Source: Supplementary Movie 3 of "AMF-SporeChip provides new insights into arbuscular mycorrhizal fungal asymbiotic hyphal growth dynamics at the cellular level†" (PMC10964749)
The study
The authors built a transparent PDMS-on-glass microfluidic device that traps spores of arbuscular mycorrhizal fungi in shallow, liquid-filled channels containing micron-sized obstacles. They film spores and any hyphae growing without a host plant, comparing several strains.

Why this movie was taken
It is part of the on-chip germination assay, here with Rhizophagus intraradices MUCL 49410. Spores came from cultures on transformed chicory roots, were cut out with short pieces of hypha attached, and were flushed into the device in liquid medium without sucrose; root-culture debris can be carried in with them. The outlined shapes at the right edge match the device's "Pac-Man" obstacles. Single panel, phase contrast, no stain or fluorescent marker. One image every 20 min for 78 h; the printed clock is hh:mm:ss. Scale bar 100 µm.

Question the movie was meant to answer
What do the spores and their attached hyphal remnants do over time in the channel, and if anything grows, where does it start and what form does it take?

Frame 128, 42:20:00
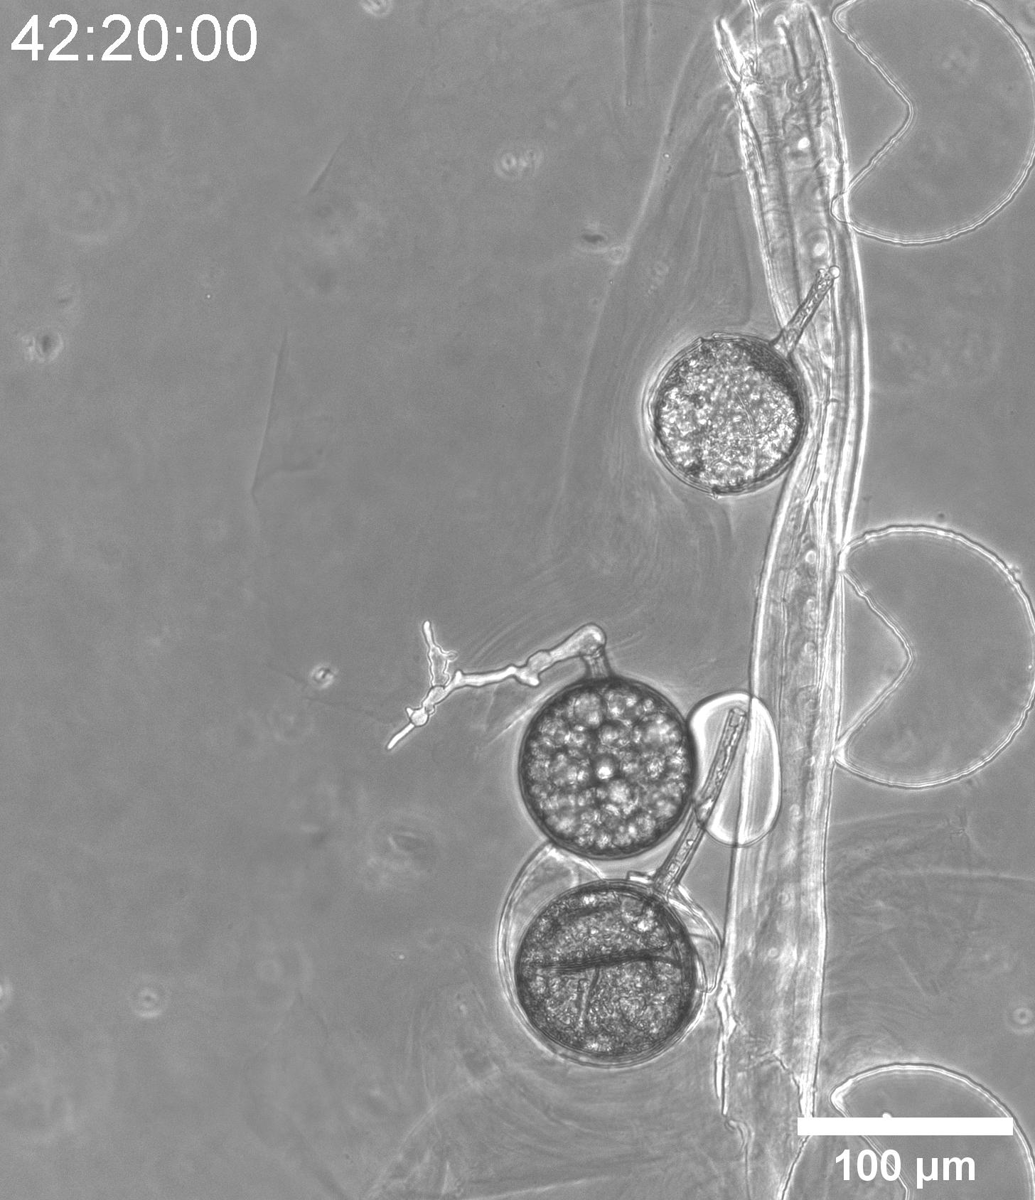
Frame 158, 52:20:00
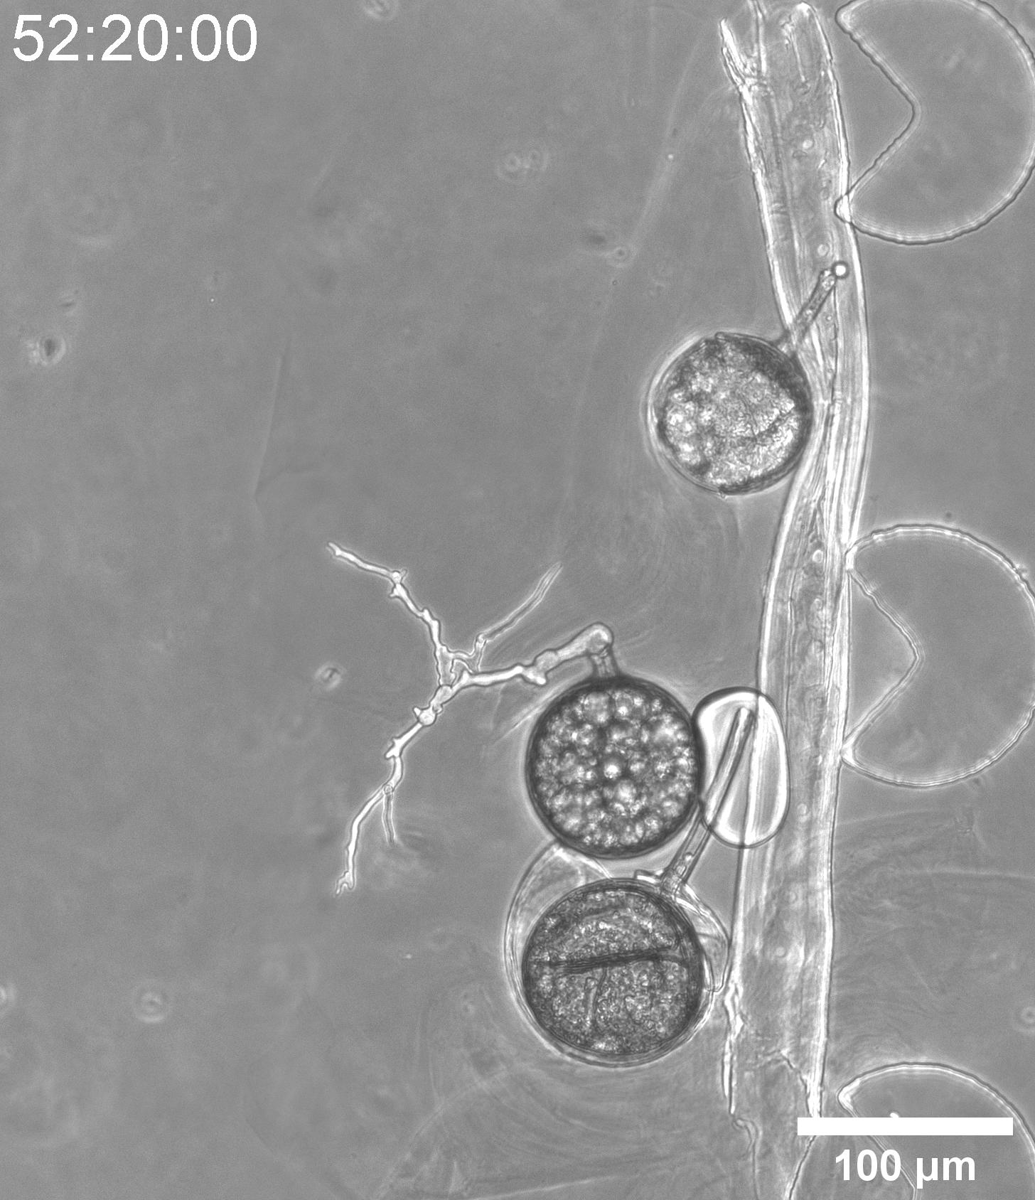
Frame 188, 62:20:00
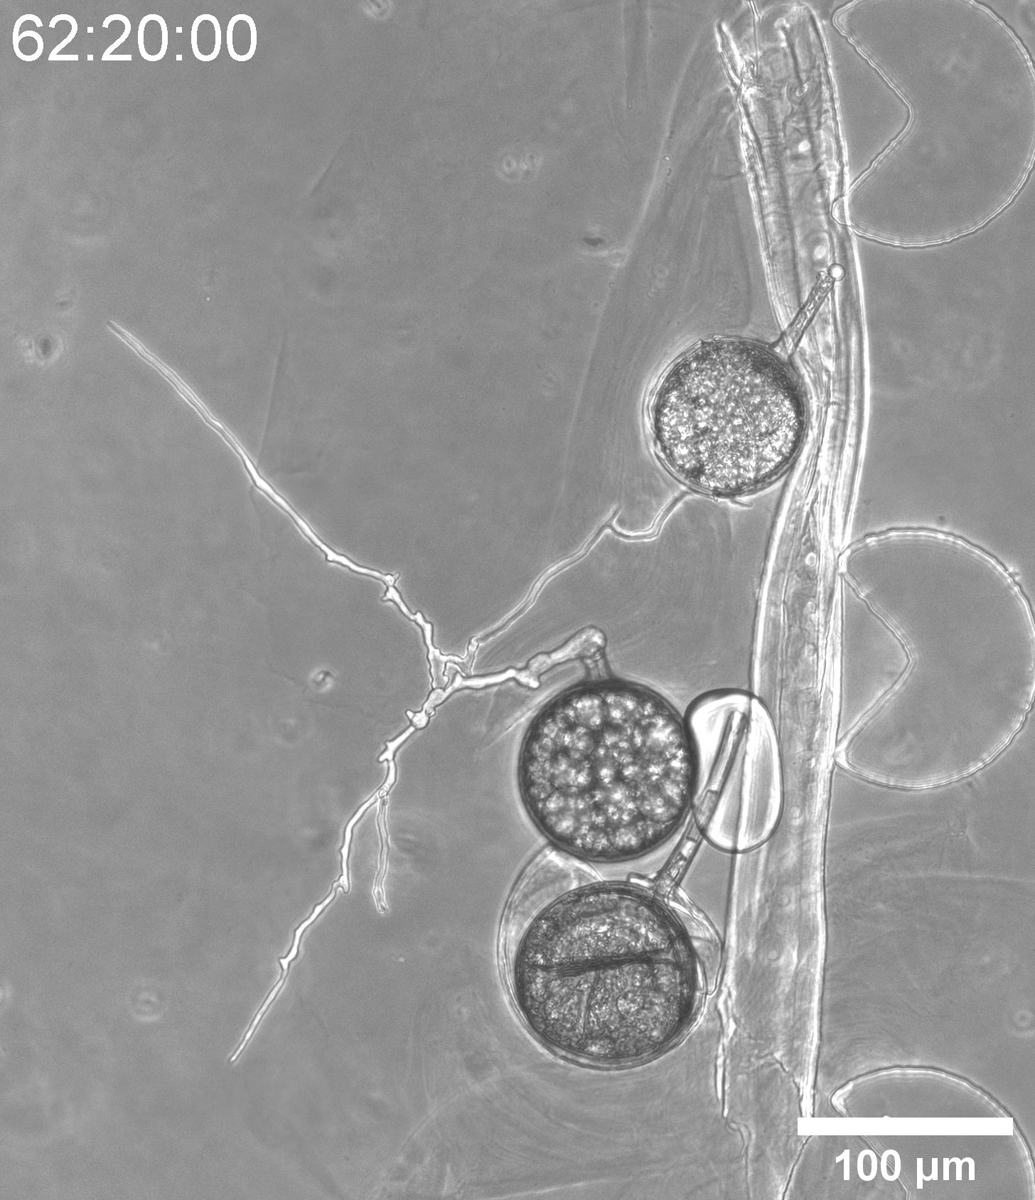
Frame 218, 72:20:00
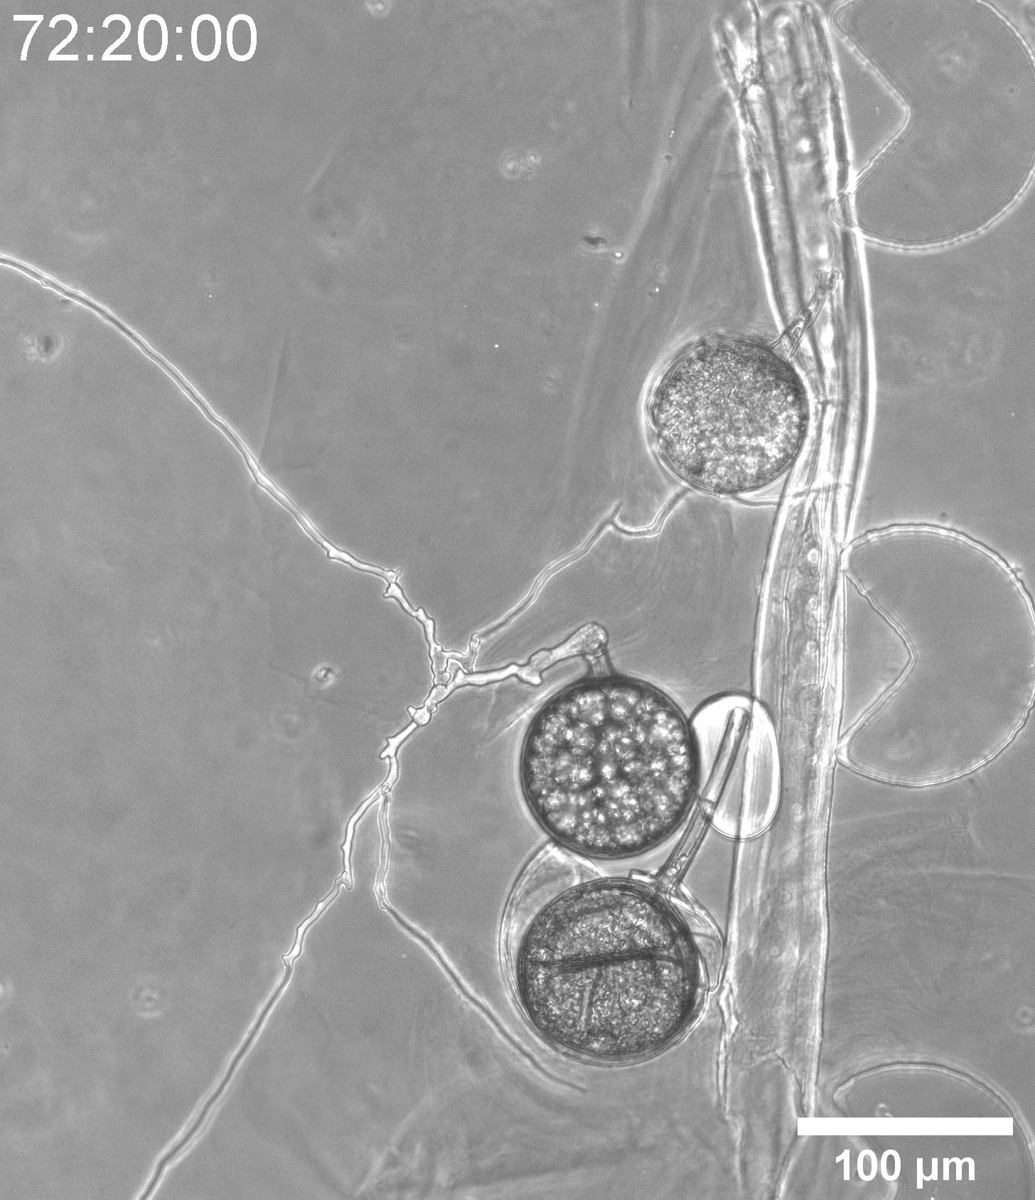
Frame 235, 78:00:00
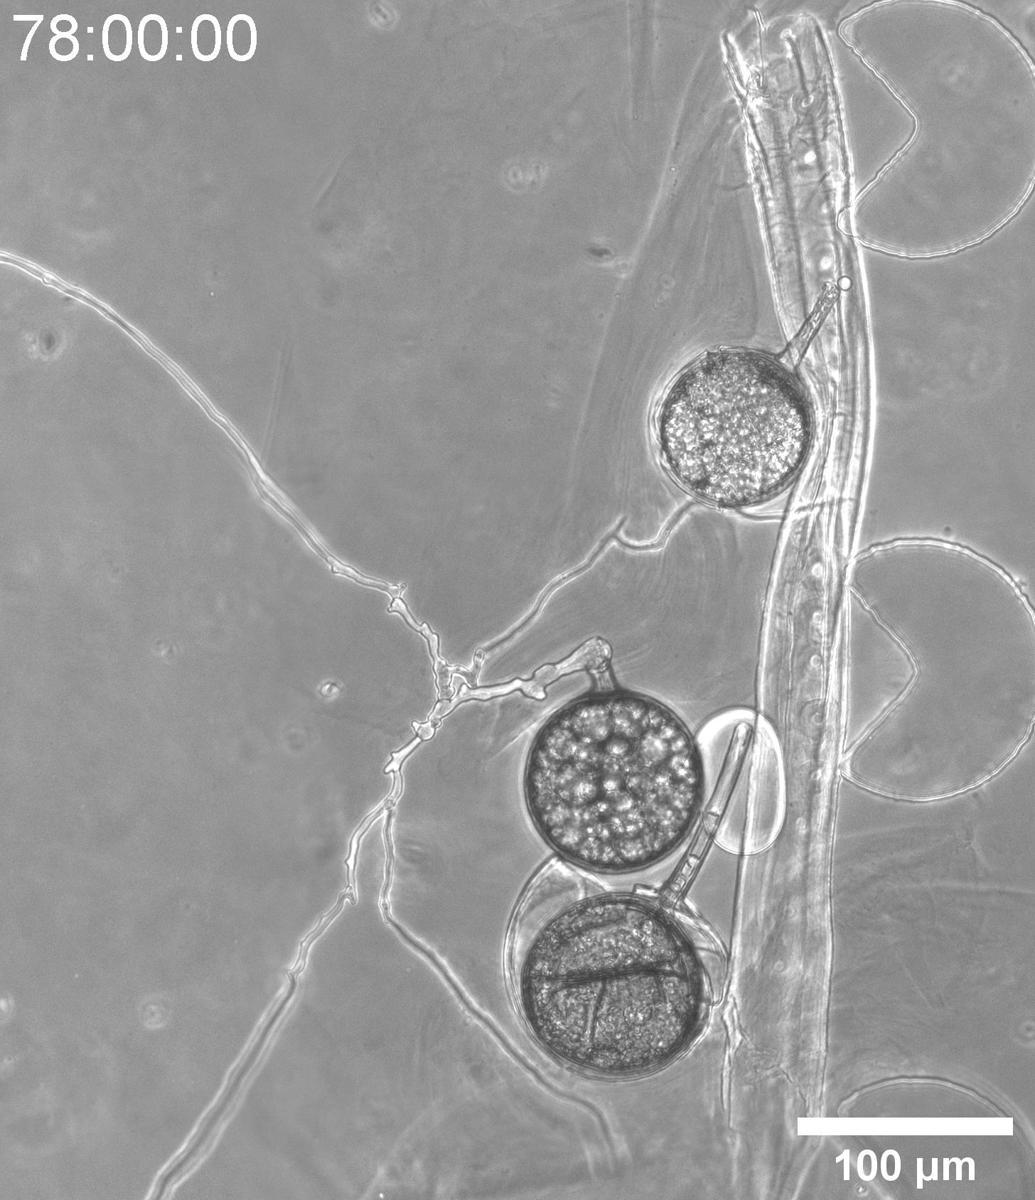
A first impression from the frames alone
The two leading tips seem to take turns growing. Seen: the far arm runs while the lower arm only creeps (about 55 h 40 min to 59 h). The far arm then barely advances from about 62 h 20 min to 64 h, while the lower arm keeps a steady fast pace. The far arm resumes and reaches its highest speed as the lower arm nears the edge of the field. Known: AM hyphae are coenocytic, so tips of one young mycelium can share cytoplasm, nuclei and pressure. Inference: the tips may compete for a limited supply that is switched between them. Independent stalls caused by channel surfaces could give the same pattern by chance, and the side branch restarting at about 65 h 40 min while both arms run argues against strict one-at-a-time allocation.

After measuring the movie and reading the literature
Two fungal arms stall at different times
In one germinating mycorrhizal spore, two growing arms each stop and start at different times for about a day, but they run together in 30 of 47 flagged frames and were slow together earlier, so this single movie does not show that they take turns.

The tests that could settle this, cutting one arm, filming many germlings, or reading out supply, cannot be run on these movies, and the only sibling pair I tracked elsewhere, in Movie 2, gave a correlation that reversed when I redrew its path. What follows rests on one germling.

A young arbuscular mycorrhizal germling grows by a few tips fed from one spore. The first reader saw two long arms apparently taking turns and suggested a limited supply switched between them. I tracked both arms, plus two others, in every frame after removing stage jitter.

Both listed episodes are real. At frames 168-178 the far arm grows at 13.1 µm/h while the lower arm creeps at 3.0; at frames 187-193 the far arm makes 1.4 while the lower arm keeps 15.2. The static tip is plain to the eye. Two more opposed episodes precede these.

Turn-taking does not follow. In frames 155-201 both arms run in 30 of 47 frames and only one in 17. Their speed correlation is weak (r = -0.09 to -0.22) and within what scrambled traces give, though the test finds a simulated alternating pair. Before frame 136 the two arms were slow together twice. Their summed growth is about as variable as independent arms would give.

Independent stop-and-go is the best account, at about two in three. A single growing tip in Movie 1 stood almost still for about 7.5 h in open space. Stalls tend to lie at bends, 11 of 13, and one apex visibly became a knob before a thinner tip emerged. But this cannot explain the finding itself: the two exceptions are the two flagged stalls, only 7 of 19 bends lie near a stall, and turning tracks slowness in only one of four arms. The cause of the flagged stalls is unknown.

Other results favour a shared supply. No joint stall follows frame 135 (0 frames against 2.8 expected, p = 0.19), correlation is negative at frames 136-160, and the third arm reappears and advances while the far arm stalls. Faint rings near the lower arm's stall also leave surface contact open.

The source paper plots stop-and-go growth for another strain before fusion (Fig. 5c) and mentions hyphae freezing mid-growth. Its figures and supplement for this strain show no tip tracks. What is left is a frame-rate record of known behaviour in one more germling.

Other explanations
(a) Competition for a shared, switched supply: about 15%. For: four opposed episodes in frames 151-193; r = -0.45 to -0.54 at frames 136-160; no joint stall after frame 135; the third arm comes out from under the upper spore at frames 187-188 and advances through frames 188-193, just while the far arm stalls (seen by eye). Against: 30 of 47 frames with both running, non-significant correlation, joint slow phases before frame 136, variance near the independent value, and side branch plus both arms running at 196-201. Third-arm growth under the spore, frames 176-187, cannot be measured, so whole-mycelium compensation is untested.
(b) Surface or debris contact: about 16%. For: faint out-of-focus rings at or beside the lower arm's stall near (279,980). Against: nothing comparable is obvious at the far arm's stall near (112,319). Depth cannot be resolved, so contact is untested.
(c) Imaging artefact: about 2%. Stalls survive registration and are seen by eye.

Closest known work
Nearest: PMC10964749, the source paper (opened). Same: multi-hour arrests and re-aiming in this device, freezing mid-growth, redistribution from blocked tips. Differs: R. irregularis before fusion or at obstacles. Left as new: only frame-rate tracks of sibling arms in one R. intraradices germling, showing stop-and-go before any visible fusion.
PMC11882455 (opened): growing tips tracked in symbiotic R. irregularis networks, with a speed distribution and averages near 240-280 µm/h. Differs: symbiotic, far faster, no sibling-tip alternation in the passages read.
PMC7138781 (opened): the 500 µm apical zone of non-septate Rhizopus stolonifer sustains its own growth after cutting, favouring tip autonomy; but branches act as a backup when the apex is damaged, a form of compensation. Another fungus.
PMC10522335 (abstract only): fungal hyphae alternate signalling and synchronise oscillatory growth before fusion. Differs: cell dialogue, not resource sharing.

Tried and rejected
Drift and repeated frames as the cause. A first threshold tracker that jumped on dim frames; replaced by first-arrival time along each path. Correlation with circular-shift and phase-randomised surrogates: not significant in the flagged range; the broad negative trough at about -8 to +8 frames is not a defined delay. Variance compensation: not clearly present. The negative correlation at frames 136-160 was a window picked after looking. Bends as a general cause: reverse test failed, 12 of 19 bends have no stall within 6 µm, and both flagged stalls lie at small turns; my first draft gave this link too much weight. Movie 2 correlation: r = 0.84 in the first draft is withdrawn, since a redrawn path reverses its sign. A first lone-tip tracker in Movie 1 failed on its masks; replaced by a kymograph. The automatic stall list missed far 157-160 and third 164-166; added by eye in a check.

